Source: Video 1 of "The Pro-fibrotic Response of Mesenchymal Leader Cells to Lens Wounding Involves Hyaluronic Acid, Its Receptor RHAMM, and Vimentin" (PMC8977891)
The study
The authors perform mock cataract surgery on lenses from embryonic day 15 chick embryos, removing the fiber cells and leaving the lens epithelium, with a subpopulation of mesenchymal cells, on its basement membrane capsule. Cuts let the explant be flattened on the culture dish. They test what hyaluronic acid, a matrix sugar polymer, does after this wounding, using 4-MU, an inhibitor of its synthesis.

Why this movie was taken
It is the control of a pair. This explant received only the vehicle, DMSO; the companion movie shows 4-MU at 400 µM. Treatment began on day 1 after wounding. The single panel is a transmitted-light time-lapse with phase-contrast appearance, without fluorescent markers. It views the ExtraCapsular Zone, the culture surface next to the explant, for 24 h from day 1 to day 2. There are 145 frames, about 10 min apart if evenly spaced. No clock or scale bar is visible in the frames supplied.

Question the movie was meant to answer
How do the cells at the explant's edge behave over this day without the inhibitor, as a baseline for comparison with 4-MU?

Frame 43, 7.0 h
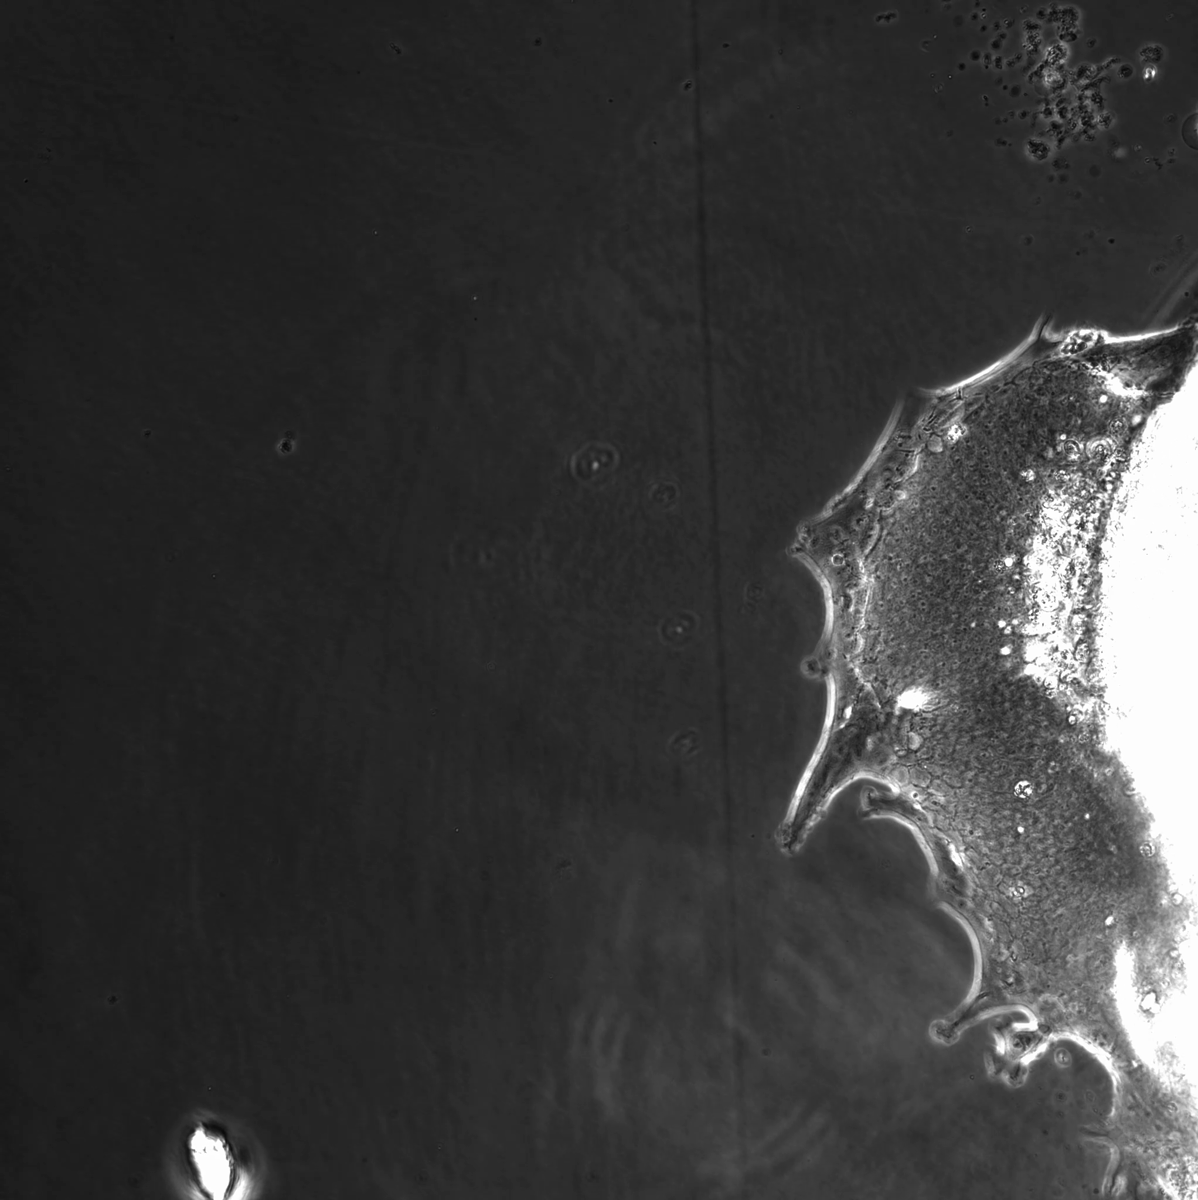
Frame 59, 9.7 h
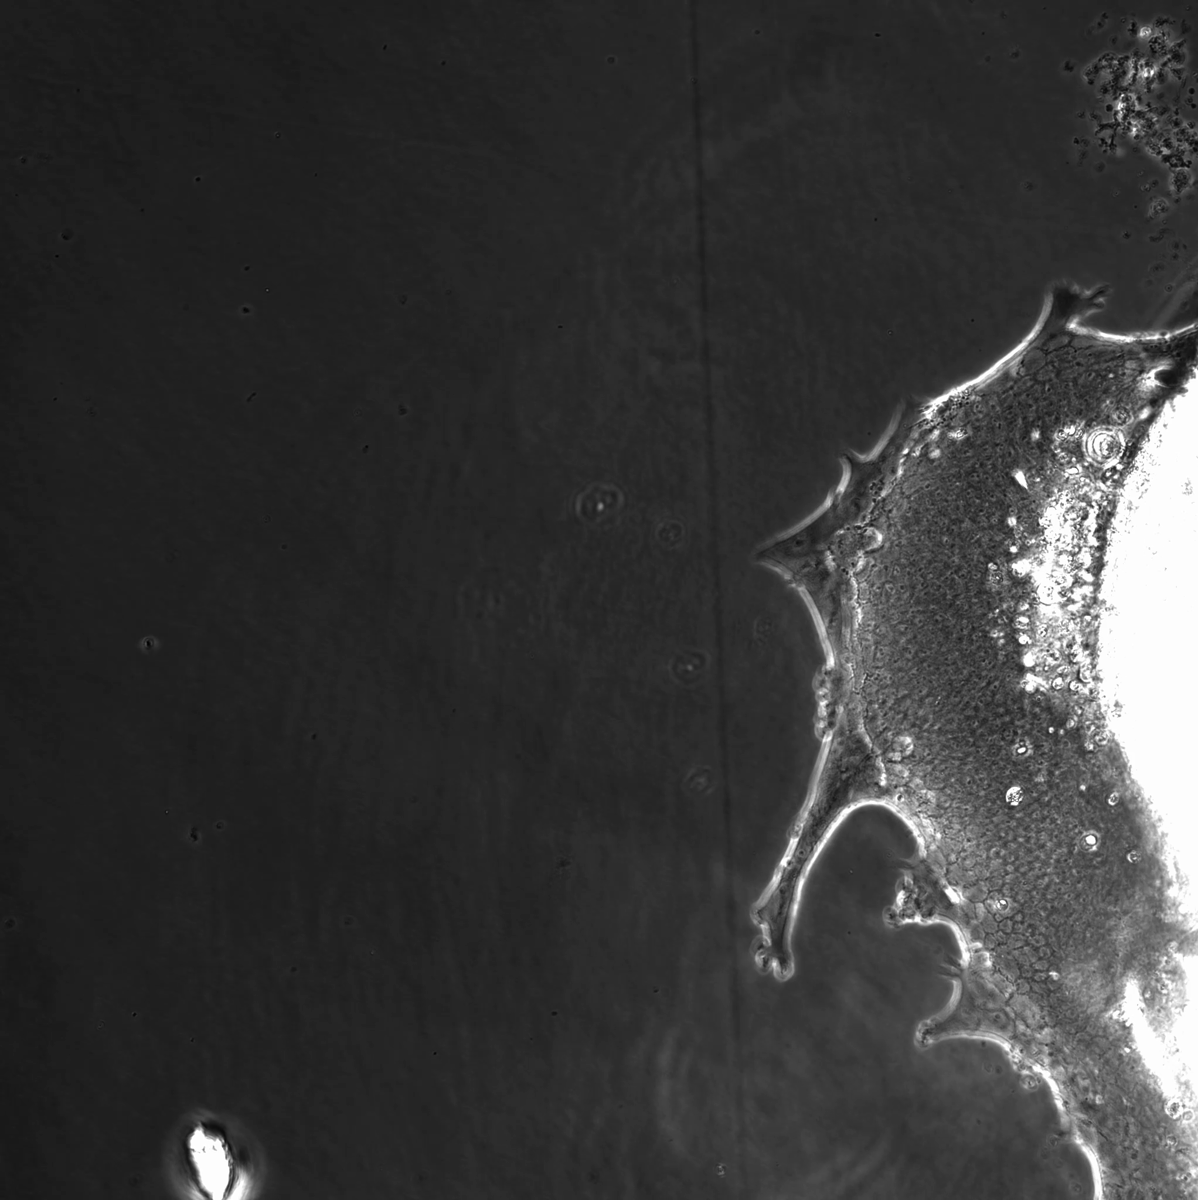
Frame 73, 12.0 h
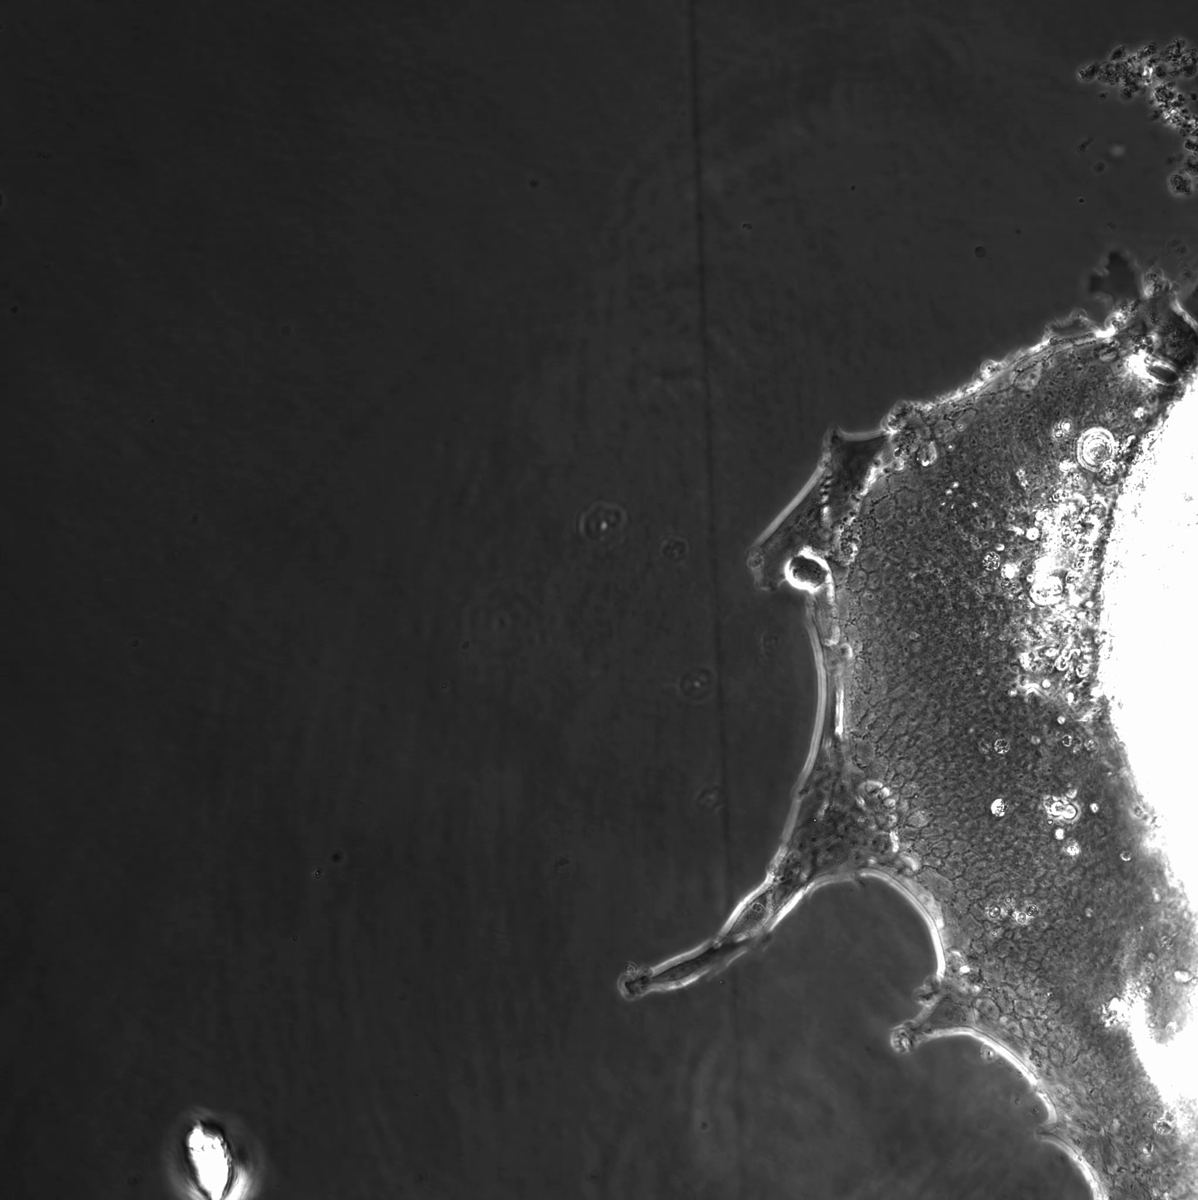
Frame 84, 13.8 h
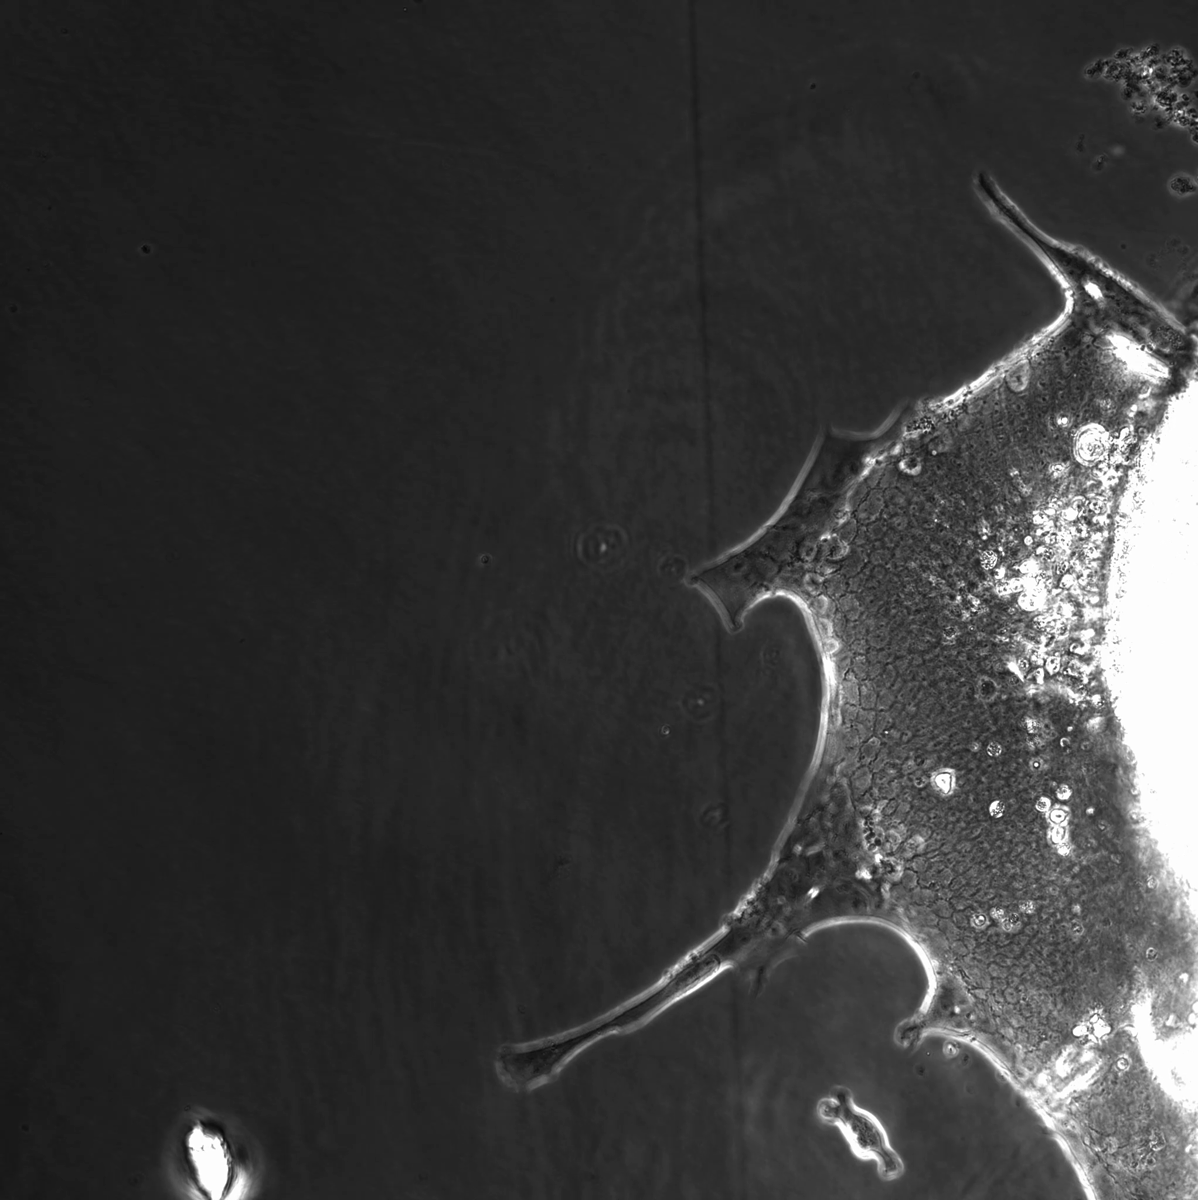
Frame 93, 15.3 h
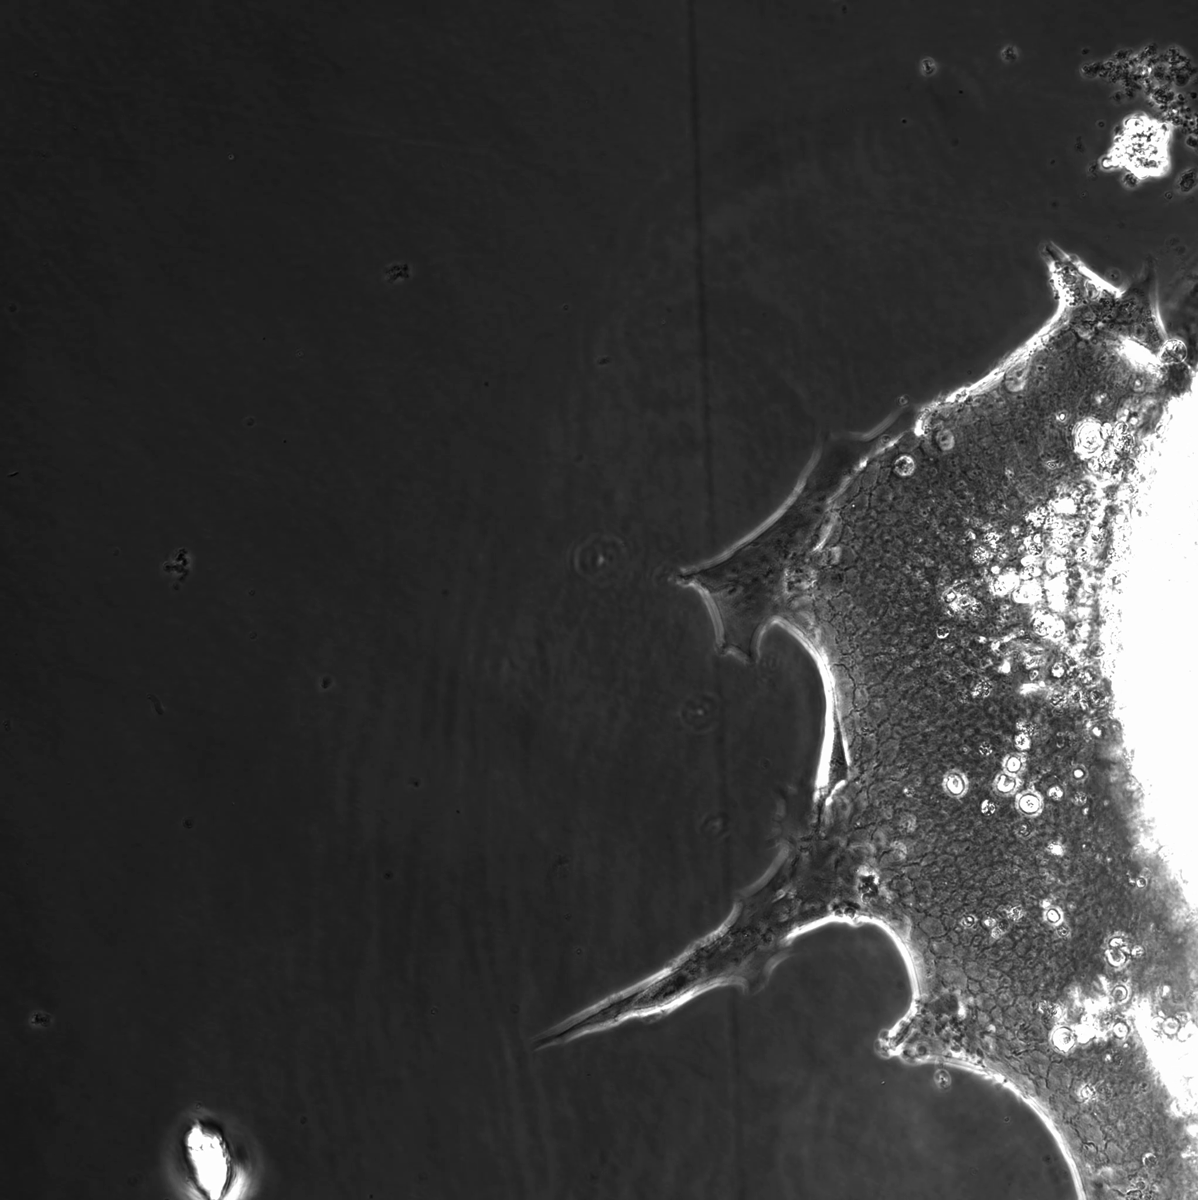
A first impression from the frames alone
The leading zone has a different texture from the followers, with a sharp, lasting inner boundary. Seen: from about 7 h the web at the strand's base is darker and granular, without clear cobblestone, and a serrated line separates it from the polygonal cells behind. On the bulge, especially after 17 h, a flat non-cobblestone band lies outside a second line that looks like an inner margin. Inference: the edge may be two tissues, an outer apron of leaders and an epithelial margin behind it, rather than one sheet whose front cells are stretched. Known from other work: mesenchymal leaders are described in this model, so the apron could be those cells; epithelial cells flattened by load are the main alternative. If so, apron and epithelial advance should be measured separately when comparing with 4-MU.

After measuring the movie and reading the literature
Leader-cell rim and epithelium behind it
In one control explant, a flat rim of front cells borders the cobblestone lens epithelium along a line that lasts on one bulge but fades at the growing web, and the source paper already labels such a rim as mesenchymal leader cells.

First, what was not shown. The movie has no marker, so the identity of the rim cells is untested; there is one control explant, so nothing here is replicated; and at one of the two sites the claimed lasting line ends at its null level.

When a chick lens explant is wounded, its epithelium spreads onto the dish behind leader cells. The first reader saw two zones and suggested two tissues.

On the bulge, a flat rim lies outside the cobblestone sheet with a bright inner margin, from the first frame rather than after 17 h. Margin contrast and brightness step exceed the largest null in 4 of 5 frames tested; at frame 145 debris spoils the null, and persistence is by eye. The step shrinks from 23 to 8 by frame 128.

At the web below the strand, the step exceeds null in 2 of 5 frames and the ridge in 3 of 5, and neither does at frame 145. Small cobblestone cells give way through larger, fainter-bordered cells to flat ones. 'Granular' failed: texture overlaps on the bulge and is lower in the web rim.

Crossing was tested in both directions at the web over the last 4.5 h. Forward, 0 of 19 trackable followers crossed. Backward, 23 of 29 trackable rim points were already in the rim; 6 came from the flat base of a neighbouring protrusion, beyond where I had marked the boundary, and none from clear cobblestone. About 80% of seeds were lost, preferentially perhaps those that changed texture. So crossing was not seen, and not excluded.

The likeliest explanation, inferred, is that the rim is mostly the known mesenchymal leader population (about 70%). Flattened epithelium may contribute at the web, and phase halo at a thickness step probably sharpens the line. Against a clean two-tissue edge, the paper's own day 2 labels are not sharply zoned: CD44 is patchy and vimentin extends well behind the edge. The 4-MU movie shows no rim, but its halo could hide one.

The main point is in the source paper. Figure 1C,D labels adjacent epithelial and mesenchymal leader zones in phase contrast, and the text says leaders rapidly populate the edge and expand. A later paper separates leaders from flattening followers in the same model. In the text, figures and supplements I read, the border is not followed in the movie, nor are rim and epithelial advance measured separately.

What remains is small: in this explant the border lasted at one site and faded at another. Useful as a caution when measuring 4-MU effects, not as a discovery.

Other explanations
1. One epithelium whose front cells flatten under load. For: graded enlargement at the late web, line at null at frame 145; no sharp vimentin border in Figure 8B. Against: bulge line above null in 4 of 5 frames; no trackable cell seen to convert (0 of 19, 0 of 29). About 20% as the whole; perhaps 40% as a contributor at the web. Not excluded.

2. Phase optics at a thickness step. For: the bright line is continuous with the free-edge halo on the bulge, and the step shrinks with time. Against: it does not explain missing cobblestone. About 10% as the whole; 60% as the reason the line looks sharp. Untested: needs a z-series.

3. Debris or rounded cells on the edge. They spoil the frame 145 null, but the rim persists without them. Below 5%.

The three whole-explanation figures and the 70% are rough and overlap, since causes can combine.

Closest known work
Nearest: PMC8977891 (source, opened). Same: two adjacent zones in phase contrast, outer one called mesenchymal leaders. Differs: it shows D3 and D6 stills; the movie adds that at D1-D2 the border was kept at one site and lost at another in one explant.
PMC9658457 (passages opened): same group and wound model; leader protrusions and flattening epithelial followers, in the CMZ rather than the ECZ. It supports both the two-population reading and rival 1.
PMC9496593 (passages opened): CD44+ mesenchymal leaders at the edge; no followed border in the passages read.
PMC10668984: search listing only, not opened.
PMC3967983: a guessed id, opened an unrelated paper; Menko 2014 itself was not read.

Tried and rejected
Texture amplitude as a zone classifier: overlaps on the bulge and has the opposite sign to 'granular' at the web.
Fixed hand-drawn lines: misplaced at frames 128 and 145.
Wide-field flow, frames 102-123: 61% of seeds below 10 px, many of them background.
Forward and backward flow at the web: 19 of 88 and 29 of 154 kept; 6 of 29 fell right of a boundary extrapolated below its last hand point, so not counted as epithelial.
4-MU as a rim-negative control: halo prevents the conclusion.
Tests that could not be run: markers on this edge, z-series, a second DMSO explant.

